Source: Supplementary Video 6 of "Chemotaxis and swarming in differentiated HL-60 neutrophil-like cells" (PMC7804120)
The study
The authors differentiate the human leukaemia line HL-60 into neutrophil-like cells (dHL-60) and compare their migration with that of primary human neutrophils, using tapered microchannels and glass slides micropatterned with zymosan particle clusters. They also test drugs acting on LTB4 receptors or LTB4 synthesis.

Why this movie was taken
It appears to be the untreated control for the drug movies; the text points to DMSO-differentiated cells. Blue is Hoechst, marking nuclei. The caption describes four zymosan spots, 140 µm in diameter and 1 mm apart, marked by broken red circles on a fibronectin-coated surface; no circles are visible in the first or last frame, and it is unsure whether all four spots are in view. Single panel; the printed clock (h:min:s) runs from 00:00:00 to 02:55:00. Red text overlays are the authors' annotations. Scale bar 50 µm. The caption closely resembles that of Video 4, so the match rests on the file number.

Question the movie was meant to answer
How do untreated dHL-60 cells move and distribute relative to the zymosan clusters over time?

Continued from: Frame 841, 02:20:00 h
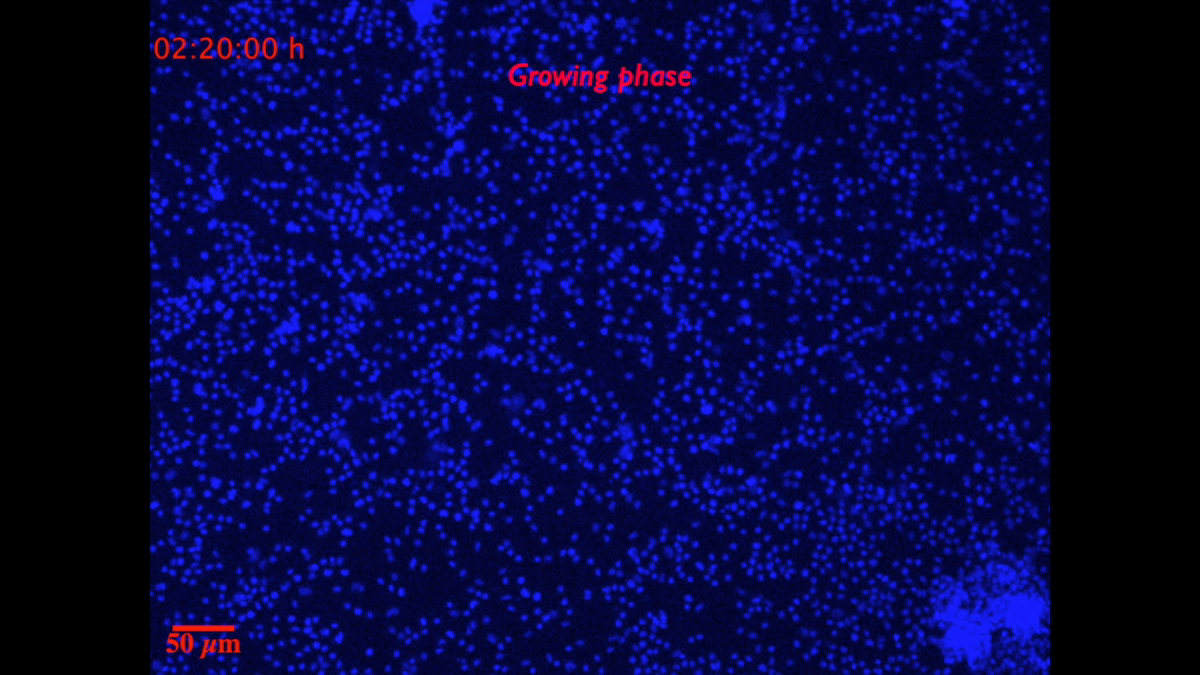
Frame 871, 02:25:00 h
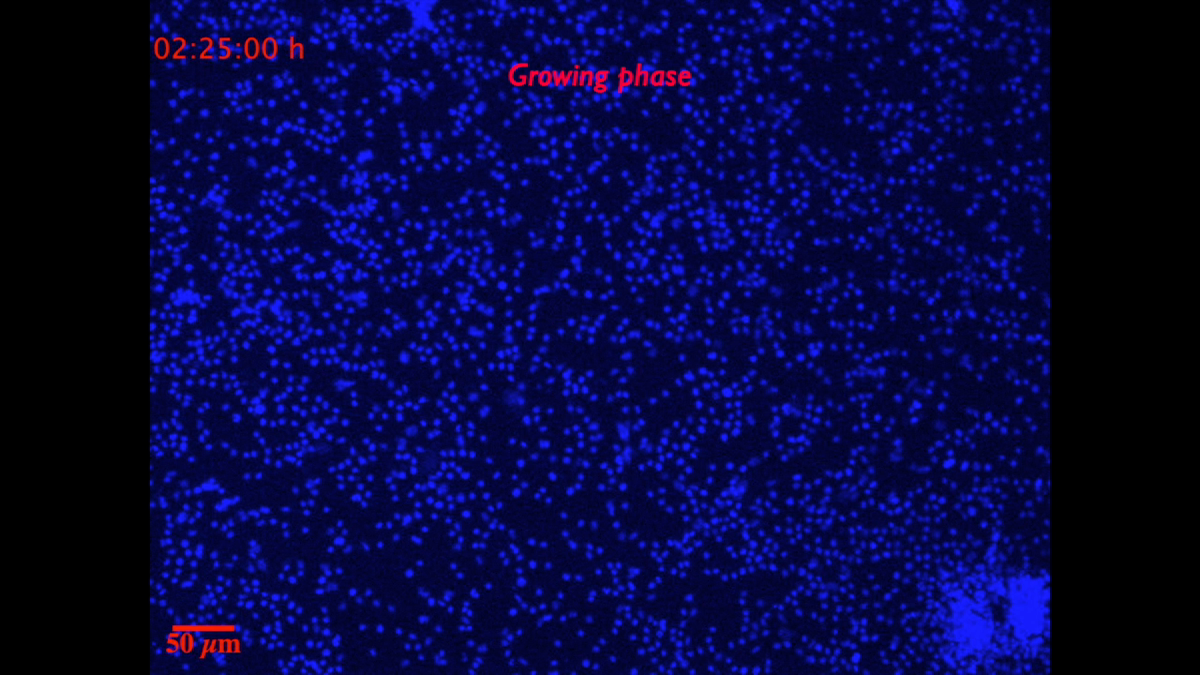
The dHL-60 aggregate on the zymosan spot is separating further into two packed masses. At 140 minutes crowded cells bridged the two cores above a lower gap. By 145 minutes that bridge has thinned and a dark cleft runs up between them. The core away from the field becomes taller and more solid, while the field-facing one tightens at its centre and keeps a loose fringe of resolvable nuclei. Bridge cells have probably crawled into one core or the other, drawn by adhesion or local LTB4. The far core reaches the edge of the view, so arrivals from outside could also feed it. The field-facing core's spread toward the middle in my last note was therefore short-lived.

Away from the spot, the upper-edge clump stays compact, with only short prongs of cells extending from it, and the smaller clump at the same edge above the spot also persists. On the far side, several clumps disperse while others form nearby, and neighbours are again widely exchanged. Cells there remain motile, and their small contacts still give no sustained growth.

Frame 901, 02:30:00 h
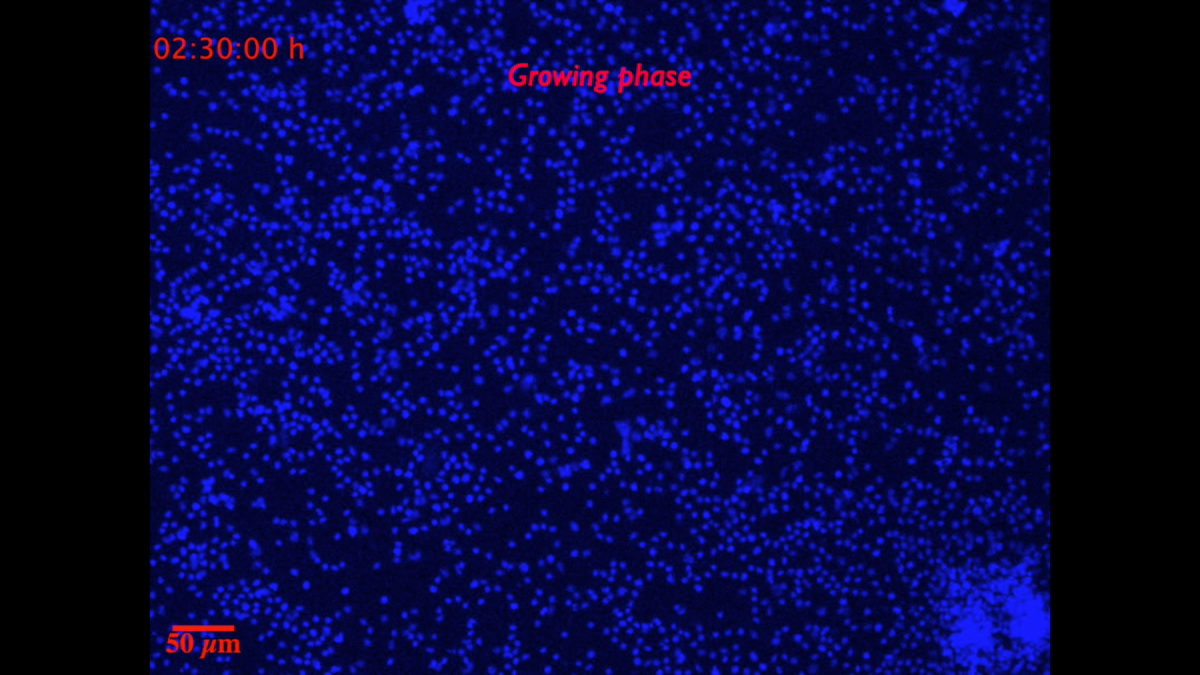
The dHL-60 aggregate on the zymosan spot is partly bridging the cleft between its two cores. At 145 minutes a dark cleft ran up between them; by 150 minutes crowded nuclei close its upper part, but the middle is still clearly less packed than either core and a gap remains below. The core away from the field has loosened at its top into resolvable nuclei, leaving its solid part lower, and a looser fringe spreads upward and toward the field. Cells probably let go of their packed neighbours, crawl into the upper gap and re-adhere, perhaps as local LTB4 peaks shift. The broader fringe could also include new arrivals, and focus may affect how solid the cores look. The cores have therefore not yet rejoined.

Away from the spot, the upper-edge clump stays compact, and the smaller one at the same edge above the spot grows denser. On the far side, about three clumps keep roughly their places while neighbouring cells rearrange, though another above them opens into a loose group. Some contacts thus hold for minutes, by mutual adhesion or stray zymosan, but still without growth comparable to the spot's.

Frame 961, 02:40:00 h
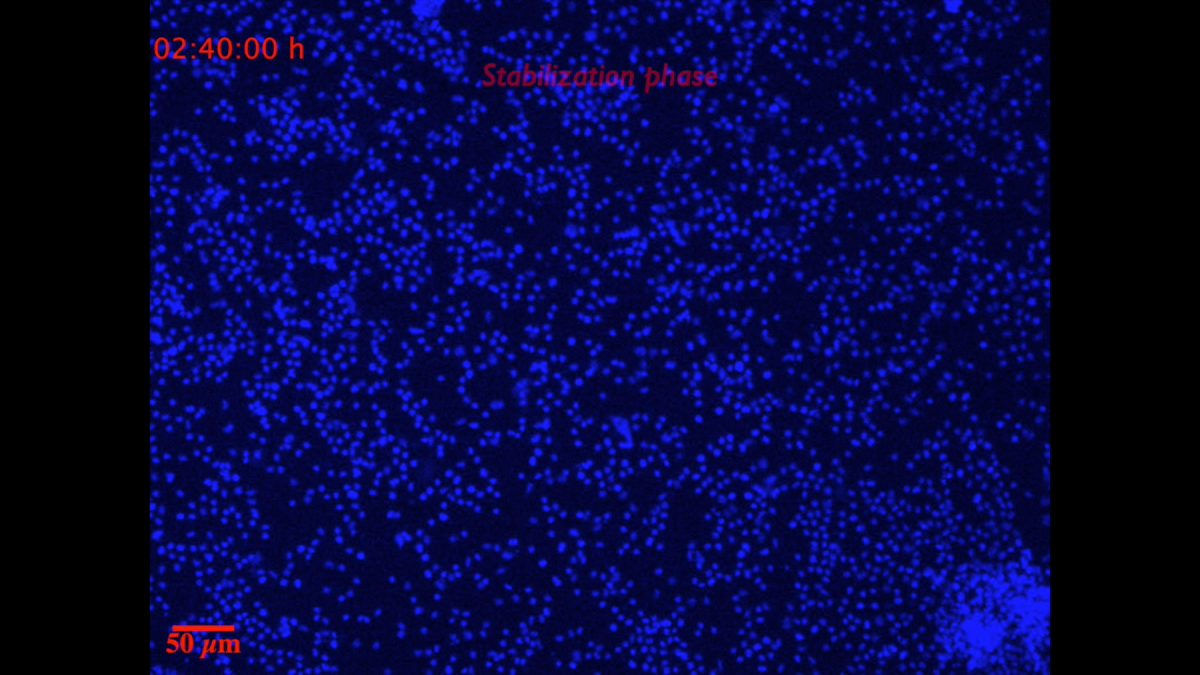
The dHL-60 aggregate on the zymosan spot holds its overall extent while its packing shifts again, in line with the authors' new "stabilization phase" label. At 155 minutes a gap still separates the solid field-facing core from a second solid core against the edge of the view. By 160 minutes that far core loosens into patches of partly resolvable nuclei and cells partly fill the gap, while the field-facing core stays solid. The plateau began well before the label: Hoechst signal on the spot stopped rising at about 110 minutes, and since about 125 the field-facing margin has drawn in by roughly a fifth. Stabilisation here seems to mean arrivals roughly balancing departures in a motile, slowly compacting mass; stacking or focus could hide net gain. In primary neutrophils, GRK2 desensitisation of LTB4 receptors and a proposed NADPH-oxidase brake on the LTB4 relay (PMC10777075) may limit swarms; Hoechst cannot show whether either acts here.

Away from the spot, most far-side clumps that held their places at 150 minutes disperse, and cells regroup into loose patches with gaps between them. The two upper-edge clumps and a small mid-field clump persist without growing much, so some local adhesion lasts without triggering a larger swarm.

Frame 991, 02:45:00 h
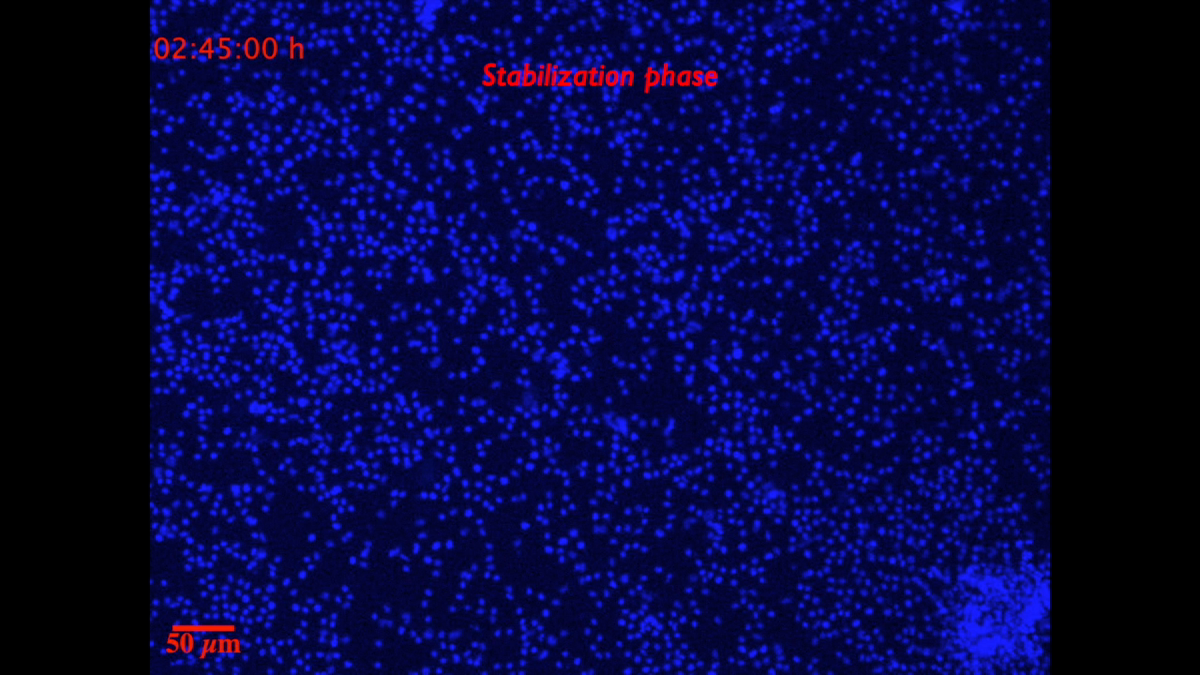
The dHL-60 aggregate on the zymosan spot stays about the same size but evens out its packing, so "stabilization" still describes its extent rather than fixed cell positions. The field-facing core, solid at 160 minutes, has opened into partly resolvable nuclei, while cells above it and toward the far side fill the former gaps. Cells probably leave the tightest packing and re-adhere nearby, without one lasting centre of attraction; flattening of a stacked core or a slight focus shift could look similar. Each dense core has now loosened at some point, which makes dead cells or a fixed zymosan patch a poor sole explanation for them.

Away from the spot, the small mid-field clump that I said persisted has loosened, and the upper-edge clump has narrowed. Far-side cells fill old gaps and open new ones without a clear overall change in density. This fits continued crawling without net recruitment, so the plateau does not reflect a general loss of motility.

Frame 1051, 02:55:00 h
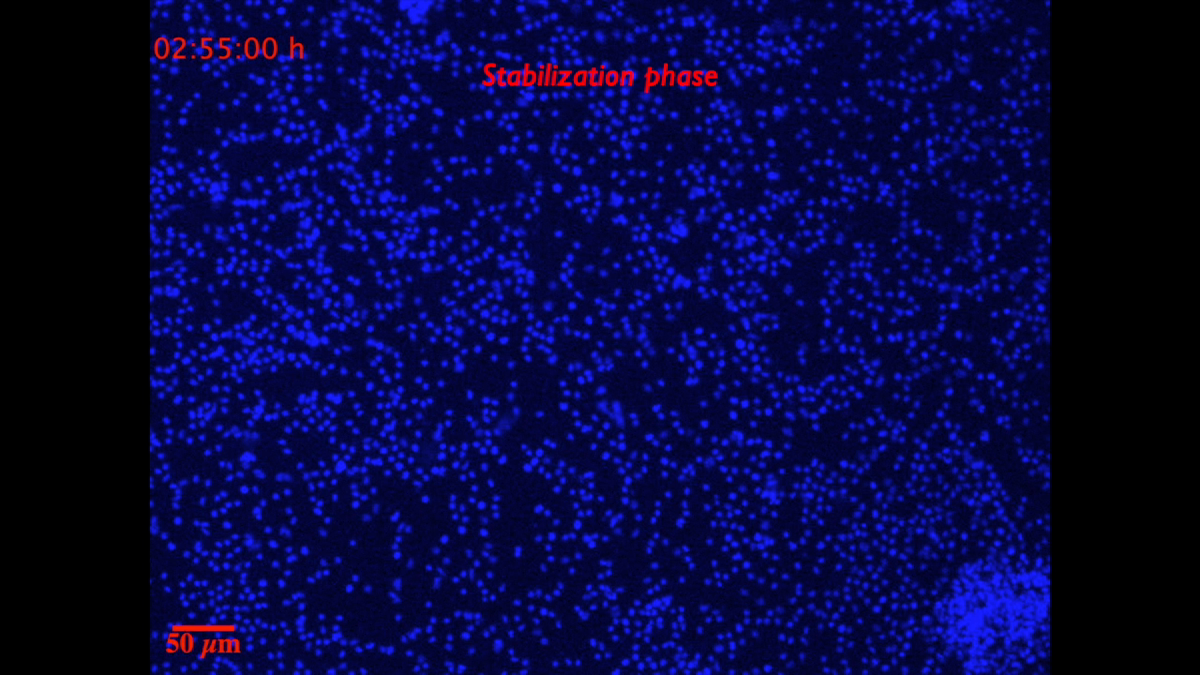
The dHL-60 aggregate on the zymosan spot ends the movie as a persistent but still mobile mass. Its field-facing core, which I described as opening at 165 minutes, packs solidly again by 170 minutes and partly loosens into resolvable nuclei by 175 minutes. Cells fill in evenly behind the field-facing margin, but the margin itself barely moves, so the mass is redistributing its cells with no clear net spread. Separate nuclei just outside remain about a third denser than in the distant field, as they have been since about 145 minutes, so cells still gather nearby without enlarging the packed mass. Repeated release and re-adhesion, perhaps following local LTB4, fits this better than a locked cluster, though focus could alter apparent packing.

Away from the spot, cells regroup into short strands around newly opened gaps at similar overall density, and only the two clumps at the upper edge clearly hold their places. These undrugged cells thus keep moving, yet sustain large-scale accumulation only at the visible zymosan target. That is consistent with swarming, but without cell tracks or LTB4 blockade it cannot separate relay signalling from random capture.

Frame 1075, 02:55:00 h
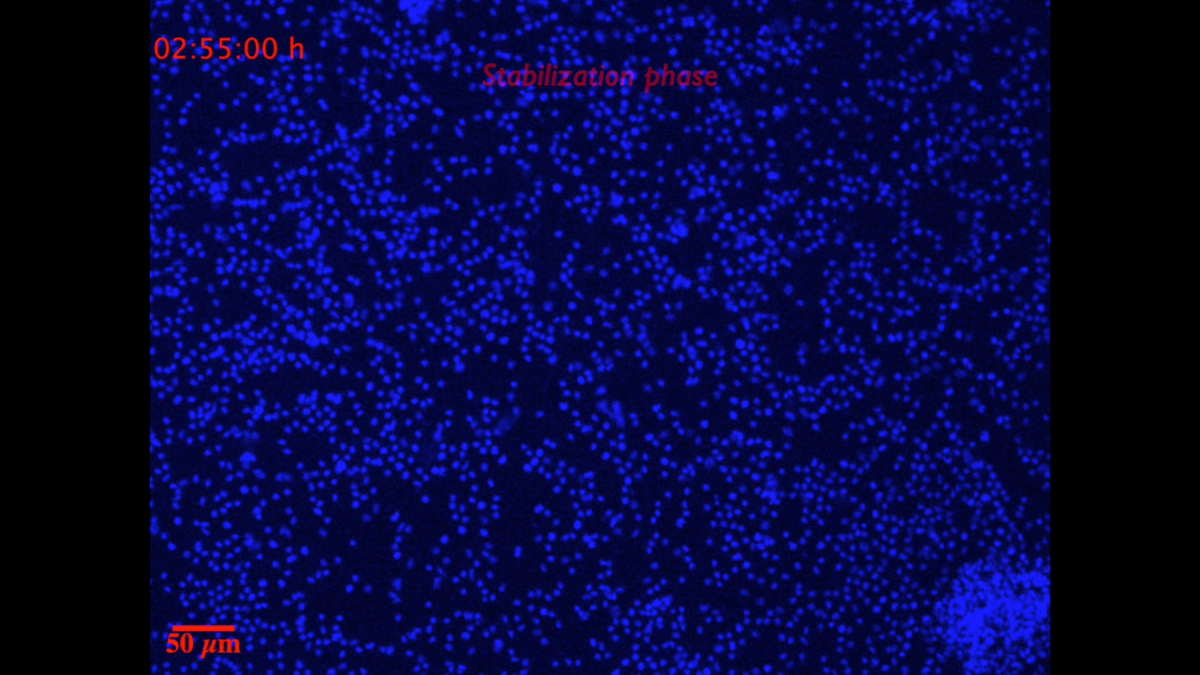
The dHL-60 cells show no new behaviour here, because the clock stays at 02:55:00 and every nucleus, both in the zymosan-spot aggregate and among the scattered cells, keeps its place. This is the same recorded moment held on screen while the authors' "stabilization phase" label fades. The stillness is therefore not evidence that the cells have stopped crawling or locked together, and the fading label does not mark the end of the plateau.

The last biological evidence remains the rearrangement up to 175 minutes, when cells were still exchanging neighbours and repacking inside an aggregate whose margin had barely moved. Whether the aggregate would later keep growing, hold its size or disperse cannot be judged from this movie.

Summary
Neutrophil-like cells that meet zymosan adhere and, as known in primary neutrophils, release LTB4 that recruits others. At time zero, dHL-60 nuclei lie sparse and scattered. By 25 minutes they are roughly two and a half to three times as numerous everywhere, probably because cells settled onto fibronectin; field density then stays nearly level. Selective accumulation at the one visible zymosan spot begins around 30 to 35 minutes, is clear by 50, and grows into a crowded mass with a graded collar by 90. From 105 minutes the cells consolidate, and nuclei overlap too much to count. Hoechst signal on the spot levels off from about 110 minutes, well before the "stabilization" label seen at 160, and from about 125 the packed mass draws in slightly while separate nuclei gather around it. Its packing keeps changing: two cores at 135, a cleft at 145 that is only partly bridged at 150 and still open at 155, and more even packing from 165 to 175. Elsewhere, cells exchange neighbours and form small clumps that mostly dissolve. Adhesion and local attraction probably hold the mass while cells inside stay motile.

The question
The movie answers this partly. Untreated dHL-60 cells start scattered (0 minutes), accumulate selectively at the zymosan spot (clear at 50 and 90 minutes), and hold a dense, rearranging aggregate there (110 to 175 minutes), while most cells remain dispersed and motile. Distribution over time is therefore clear for one spot, which the field edge cuts off. Movement is less clear: cells cannot be followed between five-minute frames, so directed migration cannot be told from random crawling and capture. This movie alone does not show LTB4 relay. In the companion drug movies, the rise in spot signal over the field by 130 minutes is about a quarter as large with BLT1 and BLT2 antagonists and about half as large with MK-886. That supports an LTB4 contribution, with one movie each and uncalibrated brightness. The other spots are not identifiable, and the match to the untreated condition rests on the file number.

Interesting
First, the aggregate's dense cores split, partly rejoin and loosen (135 to 175 minutes). This could reflect shifting LTB4 sources or changing cell-cell adhesion. I am fairly sure packing changes, but unsure of the cause because focus and stacking interfere. Confocal stacks with sparsely labelled cells, with and without BLT1 or integrin blockade, would test it.

Second, clumps away from the spot peak around 80 to 90 minutes and cover less than half that area by 175. The large aggregate may outcompete them, or cells may become desensitised to LTB4. The decline looks real; competition is a guess. The BLT-antagonist movie shows far fewer clumps, but the MK-886 movie does not, so LTB4 dependence is unsettled. Compare clump lifetimes near and far from spots, on zymosan-free fibronectin, and after GRK2 inhibition.

Third, two clumps at the upper edge, one from about 55 minutes and a smaller one from 135, recur at nearly the same places without large growth. They could sit on stray zymosan or dying cells, or belong to something beyond the view. Distance cannot rule out another patterned spot for the first: the circle measures about 105 µm by the printed bar, not 140, so it lies about 0.7 or 0.9 mm away depending on the scale used. Confidence is low. Labelled zymosan plus a death dye would decide.

